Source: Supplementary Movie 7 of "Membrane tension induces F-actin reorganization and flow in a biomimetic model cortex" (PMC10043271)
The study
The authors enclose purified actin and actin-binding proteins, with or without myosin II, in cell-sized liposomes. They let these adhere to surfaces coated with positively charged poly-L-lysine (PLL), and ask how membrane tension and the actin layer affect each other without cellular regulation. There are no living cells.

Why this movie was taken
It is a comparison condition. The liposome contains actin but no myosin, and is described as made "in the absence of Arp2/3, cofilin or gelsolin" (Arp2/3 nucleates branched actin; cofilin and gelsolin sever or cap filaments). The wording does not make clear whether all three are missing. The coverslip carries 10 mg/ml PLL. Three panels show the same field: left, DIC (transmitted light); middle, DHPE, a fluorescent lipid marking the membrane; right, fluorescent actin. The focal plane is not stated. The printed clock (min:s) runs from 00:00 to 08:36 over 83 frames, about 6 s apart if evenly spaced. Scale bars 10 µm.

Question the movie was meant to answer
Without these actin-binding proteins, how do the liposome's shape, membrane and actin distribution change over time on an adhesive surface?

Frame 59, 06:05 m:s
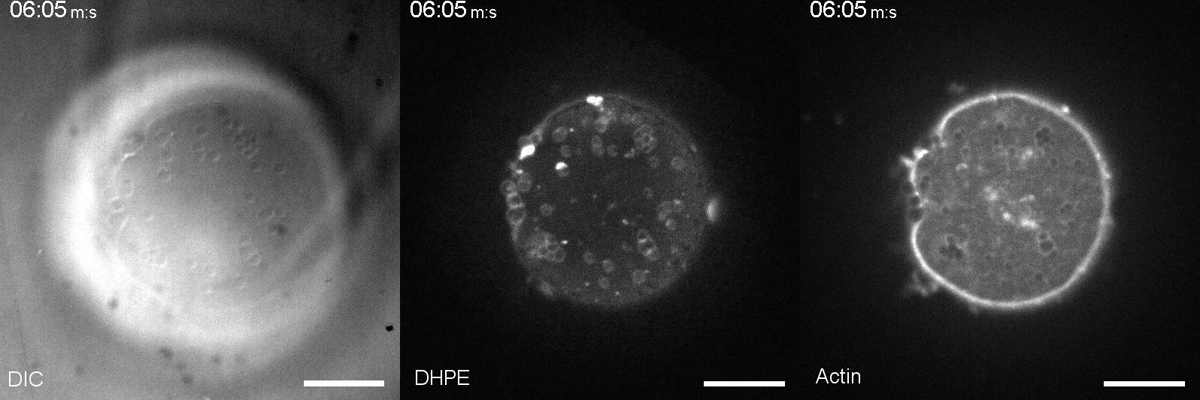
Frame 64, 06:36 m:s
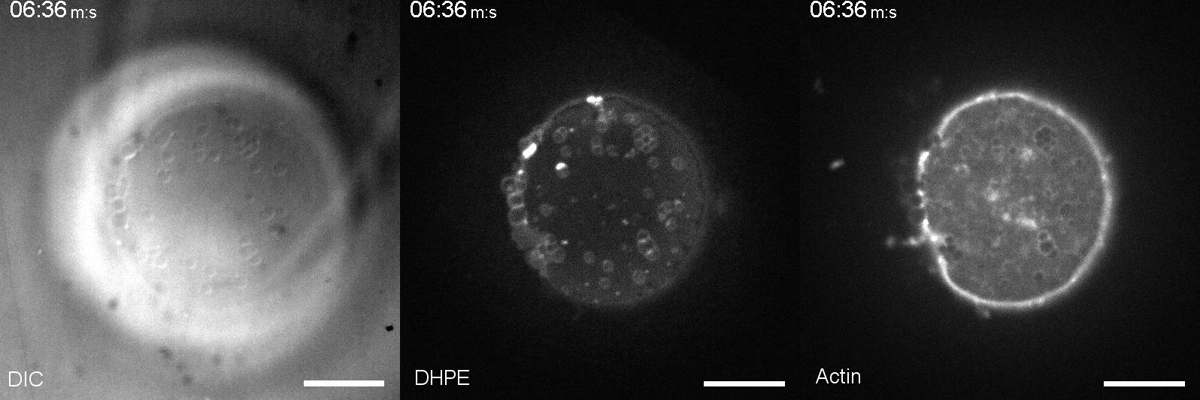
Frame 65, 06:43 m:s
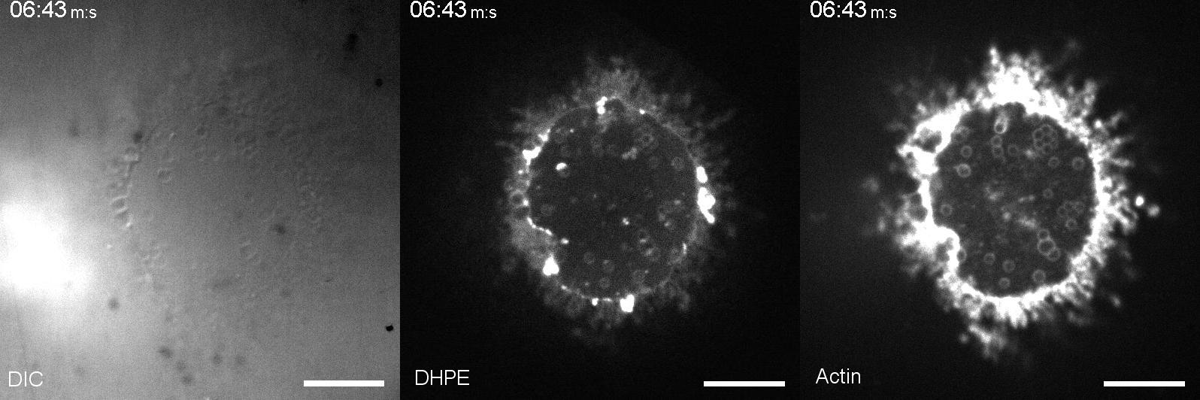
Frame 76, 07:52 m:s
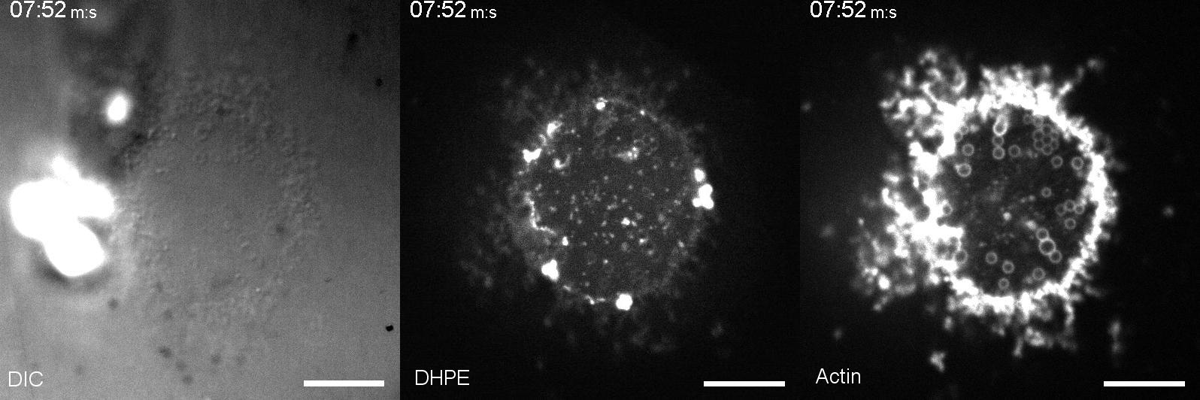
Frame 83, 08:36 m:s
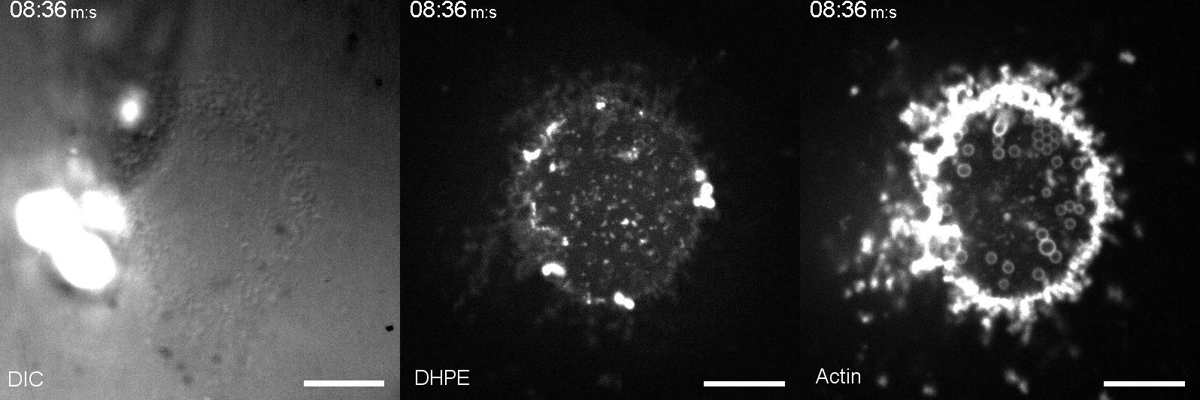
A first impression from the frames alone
After rupture, actin is scarce in the old contact and abundant around it. Frames: once the lumen is open, the patch is dark in actin apart from rings and spots, while the border and fringe are very bright. Before rupture much of the apparent actin inside the contact was probably lumenal haze, since it falls by about half in one frame. Inference: the contact may have held little cortex, with actin kept mainly in the free dome and the rim band. The band that travels outward during spreading would then be a boundary of exclusion or thinning rather than the edge of a uniform shell. Alternatives are preferential bleaching at the glass, or a fringe that is bright because the dome's actin has piled up.

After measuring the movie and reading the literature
Burst model cell leaves actin-poor footprint
When this one cell-sized membrane bag burst, half the actin light over its footprint vanished at once and a bright actin fringe appeared around it; spilled internal actin and a collapsed dome could explain this without the footprint having pushed actin away.

The first reader saw that after this liposome burst, the old contact was dark in actin and its surroundings bright. That is real, in the 1 liposome and 1 rupture filmed. What caused it is untested: there is no z-stack, no dome measurement before rupture and no second liposome of this condition.

Between frames 64 and 65 actin over the contact fell from 104 to 55, while the membrane dye in the same pixels stayed at 39 and background at 12. A focus or display change would have moved both channels; bleaching of about 1% per frame is too slow. So about half of the actin light over the contact was not bound to it. The likeliest source, inferred, is actin in the lumen. Two blister holes, dark before rupture, became level with the contact afterwards, as expected if they had displaced it. Movies 8 and 5 also lose contact actin at opening, but without a lipid channel, and Movie 5 was already losing it.

Whether the contact held little cortex because spreading excluded it is not established. In favour, the fringe carries at least 2.2 times more actin per lipid than the contact from its first frame, flat contact carries less per lipid than blister rings, and contact laid down late is as poor as contact laid down early. In Movie 2 the apical layer is far brighter than the base.

Against, the fringe is what remains of a large dome. By eye the dome had about five to nine contact areas of membrane; the fringe covers less than one and holds at least 2.3 contact-equivalents of actin. An equally dense shell could supply that by collapsing, but only if much of its lipid was lost or out of plane, because fringe lipid is just 1.1 contact-equivalents. Movie 8 shows such compaction, from 50 to 129 at one place. It is mixed on starting density: at the centre the dome added less than the contact, but nearer the edge it was already about 1.5-2 times the contact in the first pore frame.

Preferential bleaching could give at most 1.9-fold, and the even contact argues against it.

The source paper pictures dark contact and bright border in several other ruptured liposomes, though two of five in Supp. Fig. 7B keep a fairly bright contact. It explains them by disassembly, re-assembly and retraction, and its model assumes equal actin on both faces. What is left is a caution from one liposome: basal actin brightness before rupture can be about half luminal.

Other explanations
(a) First reader: contact cortex-poor before rupture, rim an exclusion or thinning boundary. About 20%, could act together with the main one. For: (i)-(iii) above; flat contact 1.5 times poorer per lipid than blister rings; late-laid contact as poor as early; Movie 2, 17-18 to 93-97 counts when the apical layer came down. Against: area budget; Movie 8 centre; ring ratios are affected by blur and geometry; no valid snow-plough measurement (rim excess negative before about frame 31); its later rise tracks a falling interior and cannot be read as accumulation.
(b) Preferential bleaching at the glass, about 5% as main cause. For: 64 frames at the post-rupture rate leave about 0.53, so up to 1.9-fold if the dome had been spared; the pre-rupture fall in contact actin is bleaching-like. Against: frame-65 step too fast; actin across the contact even although DHPE is graded (31 centre, 50 edge); spinning-disk illumination is not depth-selective (instrument; the rest established knowledge).
(c) Central disassembly and peripheral re-assembly, the paper's account for other liposomes, about 15%. For: Movie 5 contact 69 to 39 before rupture; cannot be separated from bleaching in Movie 7's slow early fall. Against: no acceleration before rupture in Movie 7.
(d) Focus or display jump: rejected by unchanged contact DHPE.

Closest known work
Nearest: PMC10043271 (source, opened). Same: dark contact, bright border after rupture, compaction of the retracting layer. Left as new: only the lipid-controlled one-frame loss (1 of 1 liposome) and the actin-per-lipid contrast. PMC11236970 (opened, passages only): same cortex system, shape changes; passages found do not treat rupture or contact actin. PMC9942188 (opened, passages only): actin in vesicles on micropatterns; passages found do not treat contact depletion. PMC6301914 (title and abstract opening only). The source's reference 24 on spreading of actin liposomes was not reached and may already describe this.

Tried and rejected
Focus or gain jump. Bleaching for the one-frame step. Rim snow-plough measure: negative in early frames because the mask took in blurred edge; not used. Movie 1 two-layer lipid control: outside/in-pore about 1.2-1.3 in frames 24-28, not the expected 2, because lipid is uneven and bleaching; it failed as a calibration and is not used. Movie 5 contact falls to -1 by its last frame because the background box rises from 18 to 32; late values not used. A check's fringe mask is wider than a check's, hence different totals. A check failed on an import.

